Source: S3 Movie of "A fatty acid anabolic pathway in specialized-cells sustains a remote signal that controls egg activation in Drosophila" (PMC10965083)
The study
The authors use RNAi to knock down fatty-acid-synthesis enzymes in the oenocytes (lipid-metabolising cells under the abdominal cuticle) of Drosophila melanogaster females, and test what this does to successive steps of female reproduction.

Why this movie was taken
It is part of the check on sperm stored in the female after mating. The female is promE-gal4>CG6432-RNAi: the driver is active in oenocytes, and CG6432 encodes a putative short-chain acyl-CoA ligase. Companion movies show a control and a FASN3-RNAi female. She was mated with a male carrying ProtB-DsRed-monomer, which labels sperm nuclei (shown in orange; sperm tails are not labelled by it). The seminal receptacle, a sperm storage organ, was dissected and mounted in a physiological medium with trehalose. Single panel, time lapse on a Zeiss Imager M2 fluorescence microscope, 0.15 s between frames, for about 10 s. No clock or scale bar is printed; scale not given.

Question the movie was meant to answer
Do sperm move within the seminal receptacle of this knockdown female, and how does their movement compare with that in a control female?

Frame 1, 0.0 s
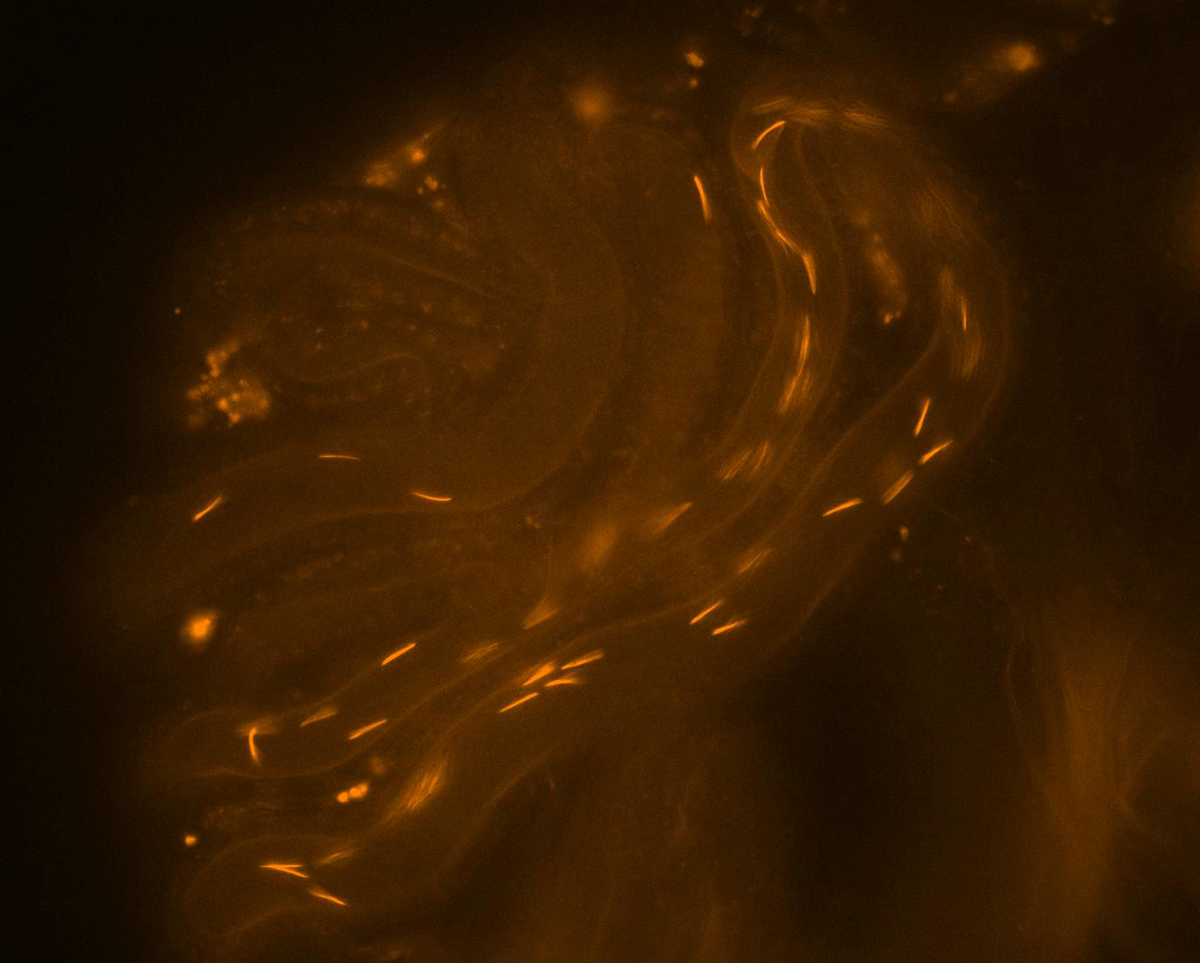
The mated female is storing sperm in her seminal receptacle, a long, blind-ended tubule, here folded back on itself, with an epithelial and muscular wall around a narrow lumen. ProtB-DsRed replaces part of the protamine packing the paternal DNA, so each thin needle is one sperm nucleus. The flagellum attached to it, nearly 2 mm long in this species, is unlabelled, so its beating can be read only from how the head is carried along or shaken. In dual-labelled sperm the tail nearly always led and the head trailed in this organ (PMC3098850), so these heads are probably being towed.

In other work, stored sperm keep moving in the receptacle, and sperm leaving it fertilise eggs as they pass. The knockdown acts in oenocytes under the abdominal cuticle, not in this organ or in the male's germline. Any effect on these sperm would therefore be indirect, perhaps through lipids or the female's general physiology.

Sperm have reached and entered storage: dozens of nuclei lie in several loops, mostly aligned with the duct, as expected where long tails share a narrow tube. Some are crisp, while others smear into parallel streaks across their long axis, probably heads swept sideways during the exposure, although defocus may account for the hazier ones. One frame cannot establish motility; the next frames must show whether nuclei change position independently of the tubule wall.

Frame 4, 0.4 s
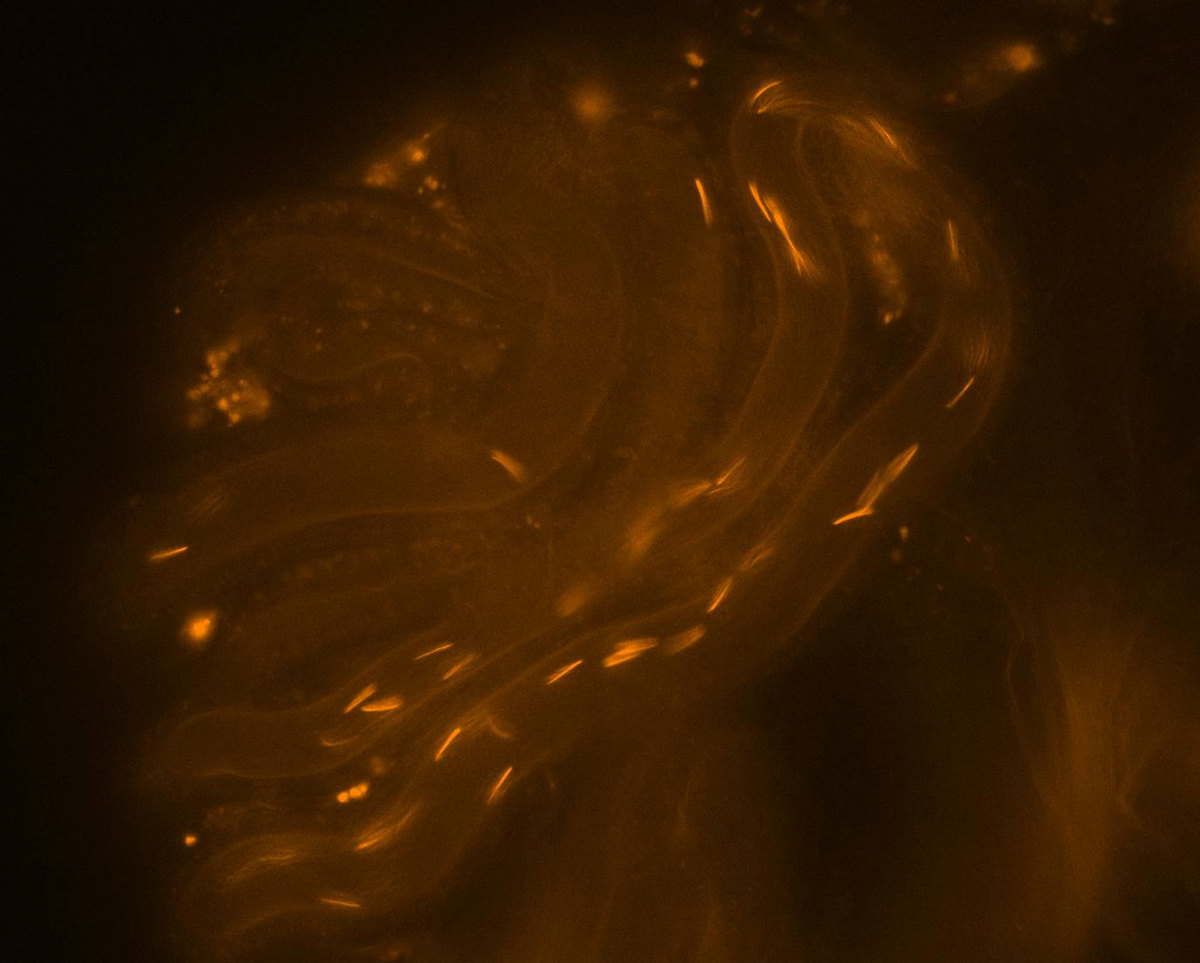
The stored sperm are motile: within half a second many heads have changed place along the receptacle while its walls and the autofluorescent debris stay put, so muscular squeezing of the tubule is not carrying them. Bulk fluid flow is unlikely too, because in one sparse loop two heads travel opposite ways. One goes about two nuclear lengths along the wall, then swings across the lumen and changes its tilt from frame to frame; the other advances more steadily.

The force probably comes from waves beating along the unlabelled tails, although in the crowded loops neighbouring tails may also push a head along. Nuclei turn from crisp to smeared and back, which supports lateral sweeping during the exposure for many of the streaks. One nucleus in an adjacent loop hardly moves; it may be immotile or held in place.

So oenocyte CG6432 knockdown has not abolished sperm movement here; whether it is slower than normal requires the control.

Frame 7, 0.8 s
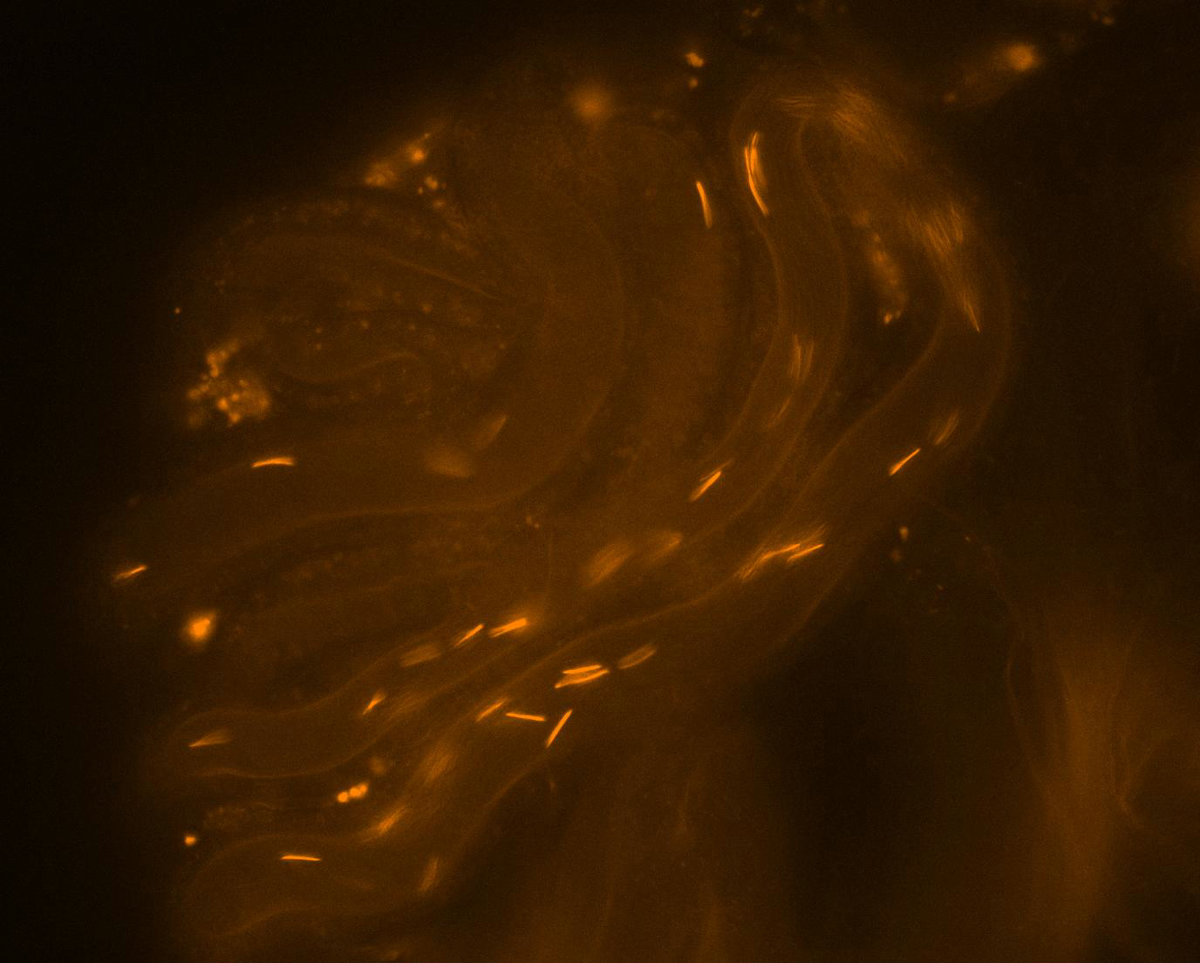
The stored sperm keep swimming, with two-way traffic in more than one loop. In the sparse loop one head carries on to its outer end while another travels inward. Behind it the head that had been running inward has probably turned and now heads outward, although a hazy neighbour coming into focus could look the same. Heads also part in opposite directions in the lowest loop. A single fluid current or squeeze would not readily do this, which strengthens the case for propulsion by the tails. Elsewhere a small group moves along its loop in the same direction, so neighbouring sperm may share a heading, perhaps because their long tails lie together.

One head tracks the duct wall for about two nuclear lengths in under half a second, roughly 40 µm/s if the nucleus is taken as about 9 µm, since no scale is given. Others tilt obliquely, or blur into fans at the upper bend, probably swept sideways by flagellar waves. The nuclei alone cannot show which end leads.

The isolated nucleus in the neighbouring loop remains fixed, so it may be immotile, or its head may be trapped.

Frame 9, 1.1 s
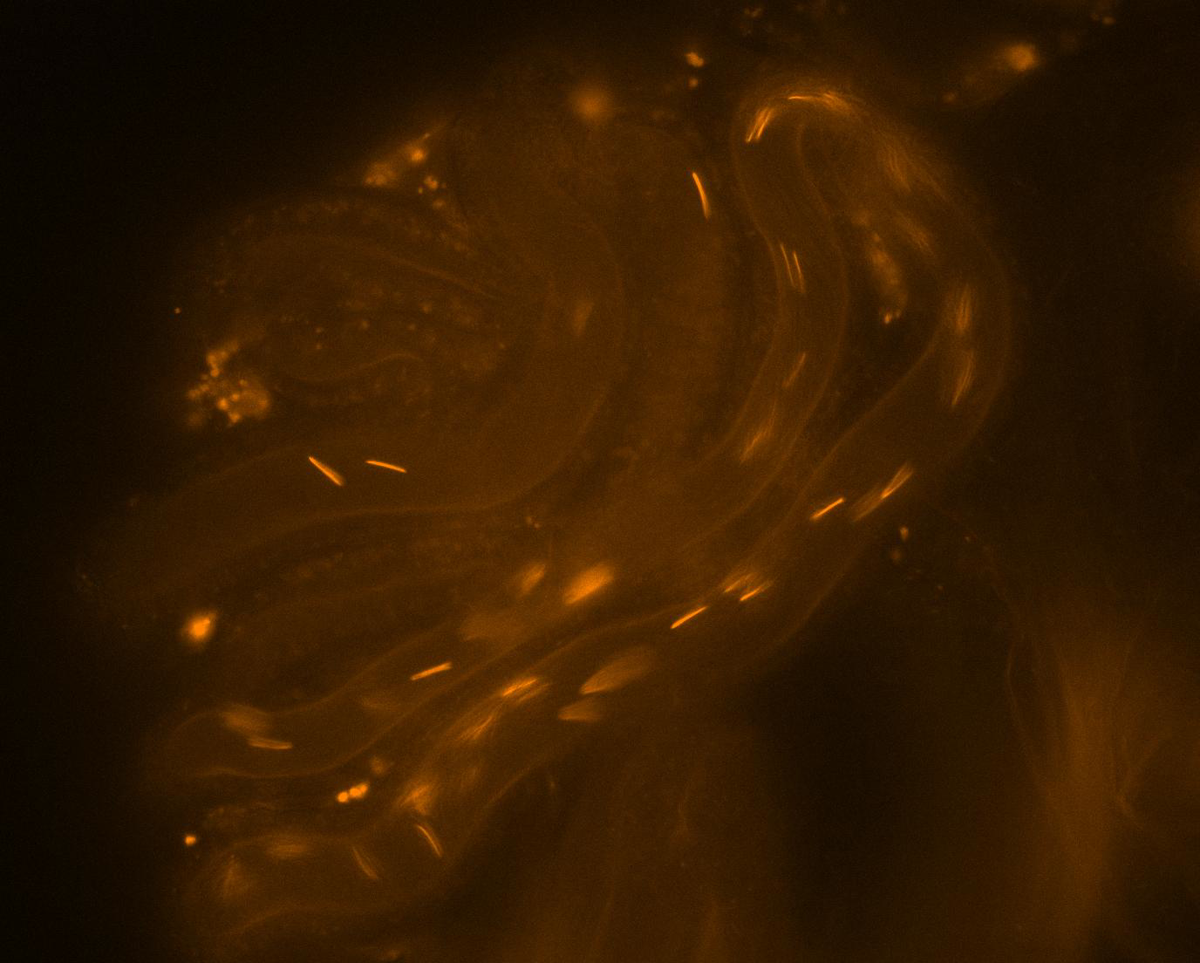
The stored sperm pass one another in opposite directions within the same lumen, which further argues against a bulk current. In the sparse loop two heads close to within about a nuclear length, one heading inward and the other outward. In the crowded lower loop two oblique heads near one wall travel up the duct, while neighbours along the other side appear to go down. The oblique heads then smear broadly, probably swept sideways by the beating tails.

Progress is uneven. On the outer limb several heads probably advance in file, the clearest by two nuclear lengths or slightly more in 0.3 s (about 60 µm/s on the earlier size assumption). At the upper bend a pair covers roughly one length together, turning with the curved wall, which seems to steer it.

The isolated nucleus I called fixed has now slid by about a quarter of its length along its own axis, so it is not rigidly anchored; it may be loosely held or moving weakly.

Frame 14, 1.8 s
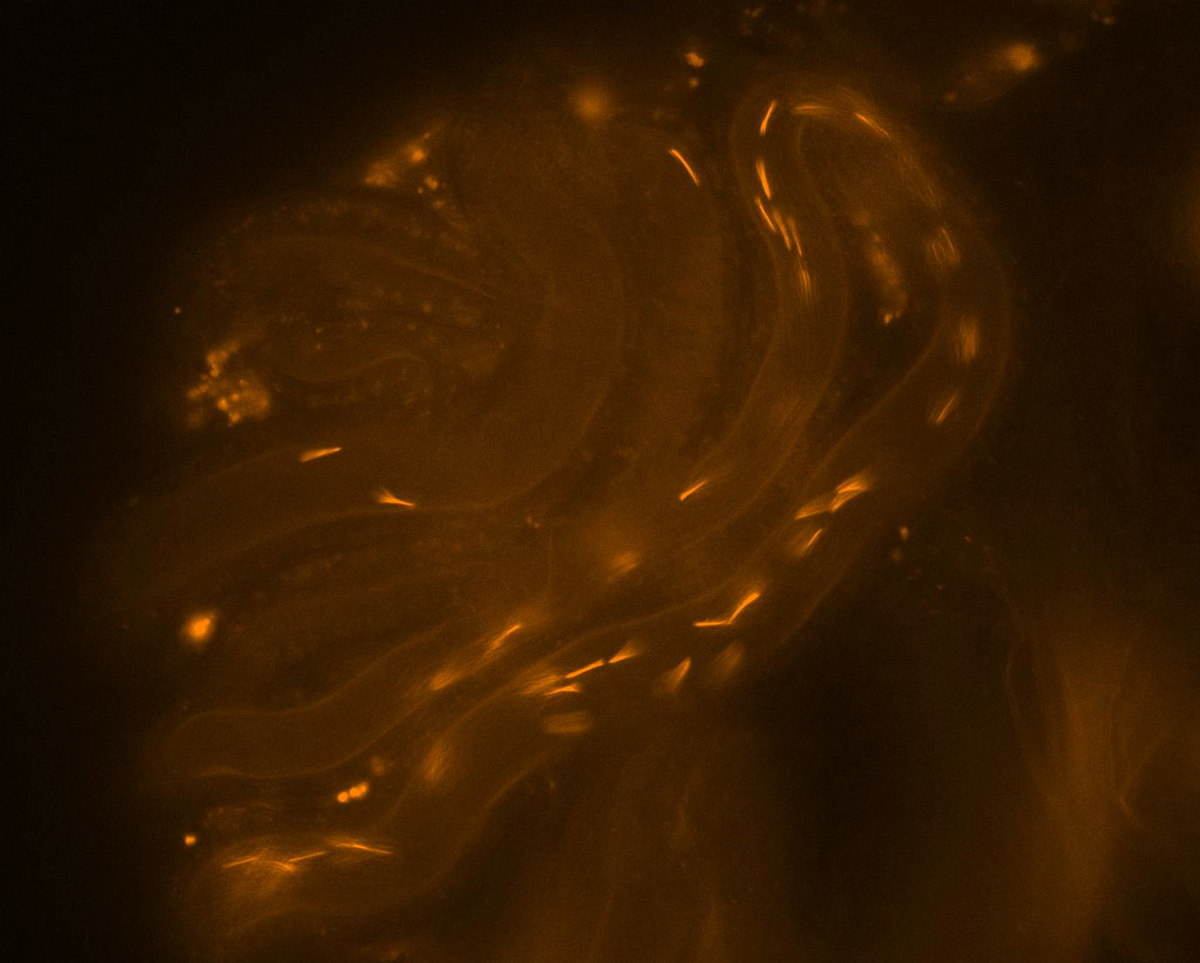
The stored sperm have completed a pass in the sparse loop: the two converging heads drew level in the lumen and then separated. The inward-going head, nearer the wall, then swung almost across the duct, blurred into a fan, and realigned within one frame, by which time it had slipped back slightly the way it came. A flagellar wave probably threw the head sideways, since the wall and the other head were not disturbed; the sperm may also be changing direction.

Speeds differ between sperm. On the inner limb near the upper bend, one head probably climbs steadily by about three nuclear lengths in 0.75 s, near 40 µm/s on the earlier size assumption, and joins several others in a loose file. The isolated nucleus slides a further two-thirds of its length toward the top of its loop, turning with the curved duct, so it is neither fixed nor trapped as I first suggested; it may be weakly propelled or slowed by wall contact.

In the crowded lower loop, heads bunch briefly and then spread out, apparently heading down the duct, though individual identities there are uncertain.

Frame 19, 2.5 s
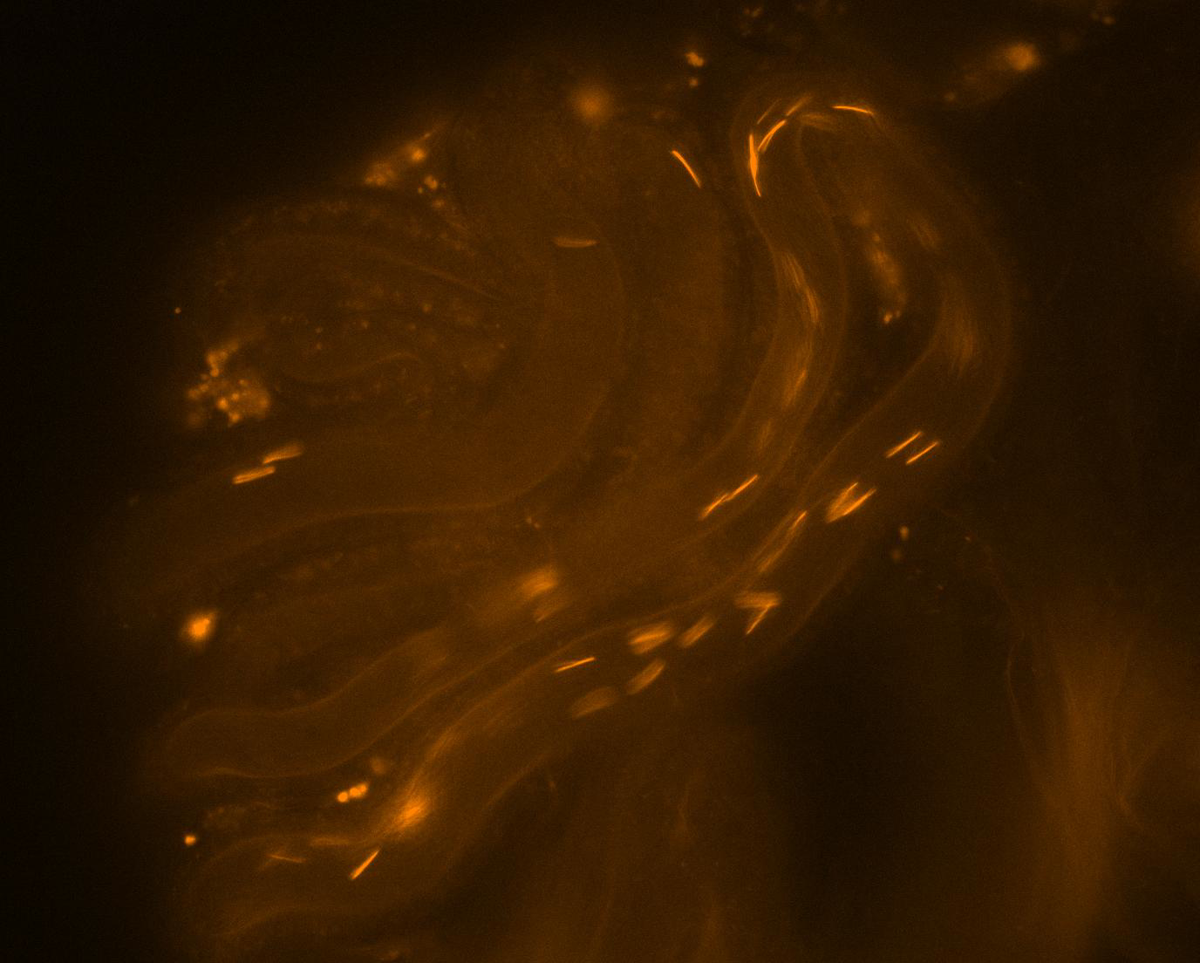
The stored sperm sort into opposing streams within one lumen of the lower loop. Several blurred heads, probably swept together by bundled tails, travel down the duct as a bright cluster, covering three to four nuclear lengths in 0.45 s. Heads along the outer wall meanwhile go up in loose file. The leader covers about four lengths in 0.6 s, whereas the one behind manages about two in 0.75 s, although tracking is tentative in this crowd. Wall contact and tail alignment may help keep the two streams apart.

In the sparse loop both heads now go outward, and the trailing one crosses the lumen and catches up. Followed from frame to frame, this is the head that had been travelling inward, so the sperm has reversed, and its sideways swing came at the turn. Farther along this loop another head comes into focus and also advances outward before slowing.

The isolated nucleus barely moves: it reaches the top of its excursion and starts to slip back, so its earlier creep was intermittent. Vigorous swimming elsewhere makes a receptacle-wide loss of motility unlikely.

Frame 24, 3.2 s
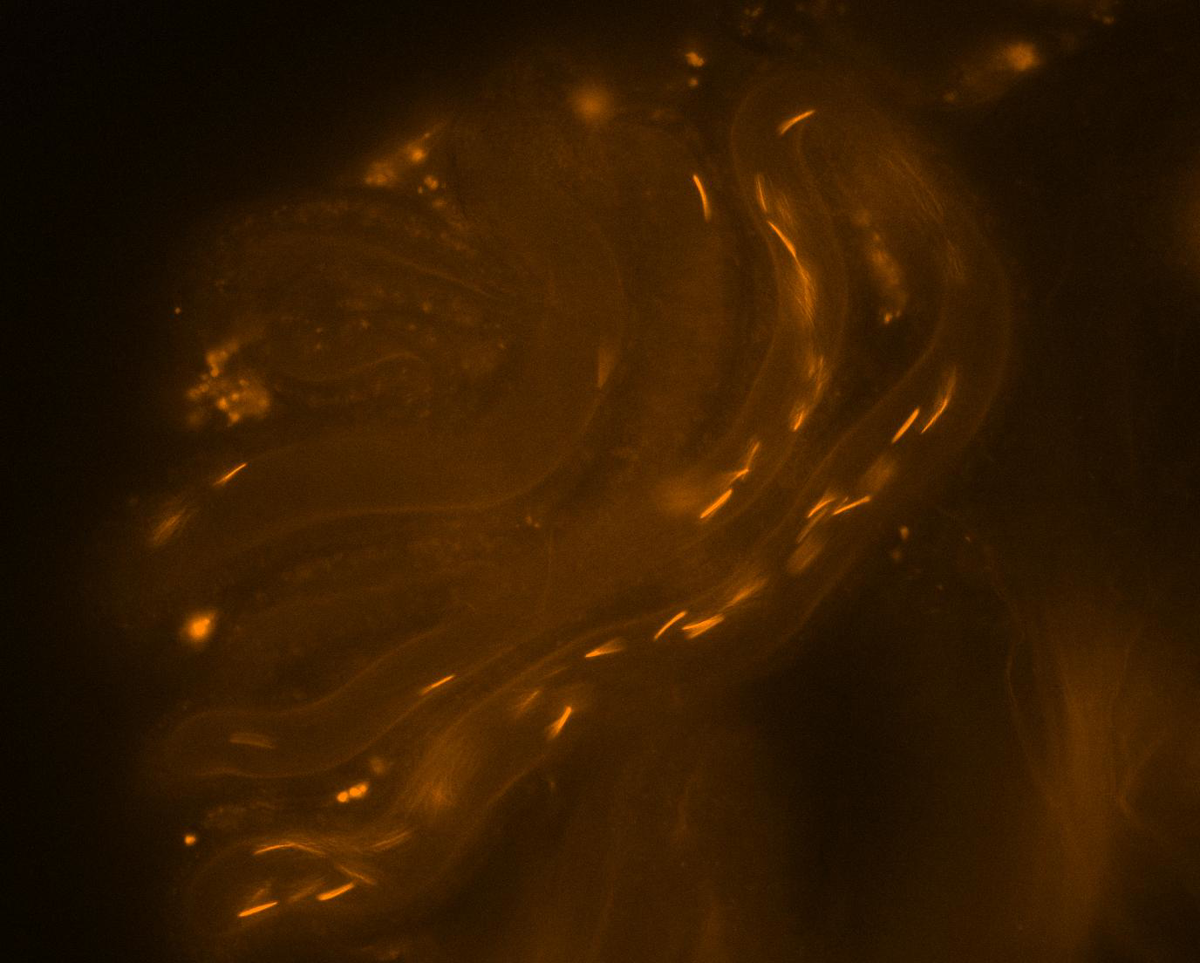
The stored sperm swim in bursts as well as steadily, so their speed depends on when they are sampled. In the sparse loop, the head that had slowed hardly advances for about 0.45 s, then turns along the outer wall and covers two to three nuclear lengths in 0.3 s. Its flagellum probably regained thrust once head and tail lined up with the duct, though release from a wall or another tail is possible. Farther along, the two heads overlap, then one runs outward while the other stays.

In the inner limb, a hazy group, probably a bundle below the focal plane, moves about four lengths toward the upper bend, while heads from the bend appear to descend toward it. In the lower loop, the bright cluster disperses toward the duct's turn as another head climbs the outer wall, slowing as it goes.

The isolated nucleus slides about three-quarters of a length back down its loop and is again where it began. It has reversed rather than advanced, which suggests weak propulsion in alternating directions, or a head tugged to and fro by a partly held tail, rather than immobility.

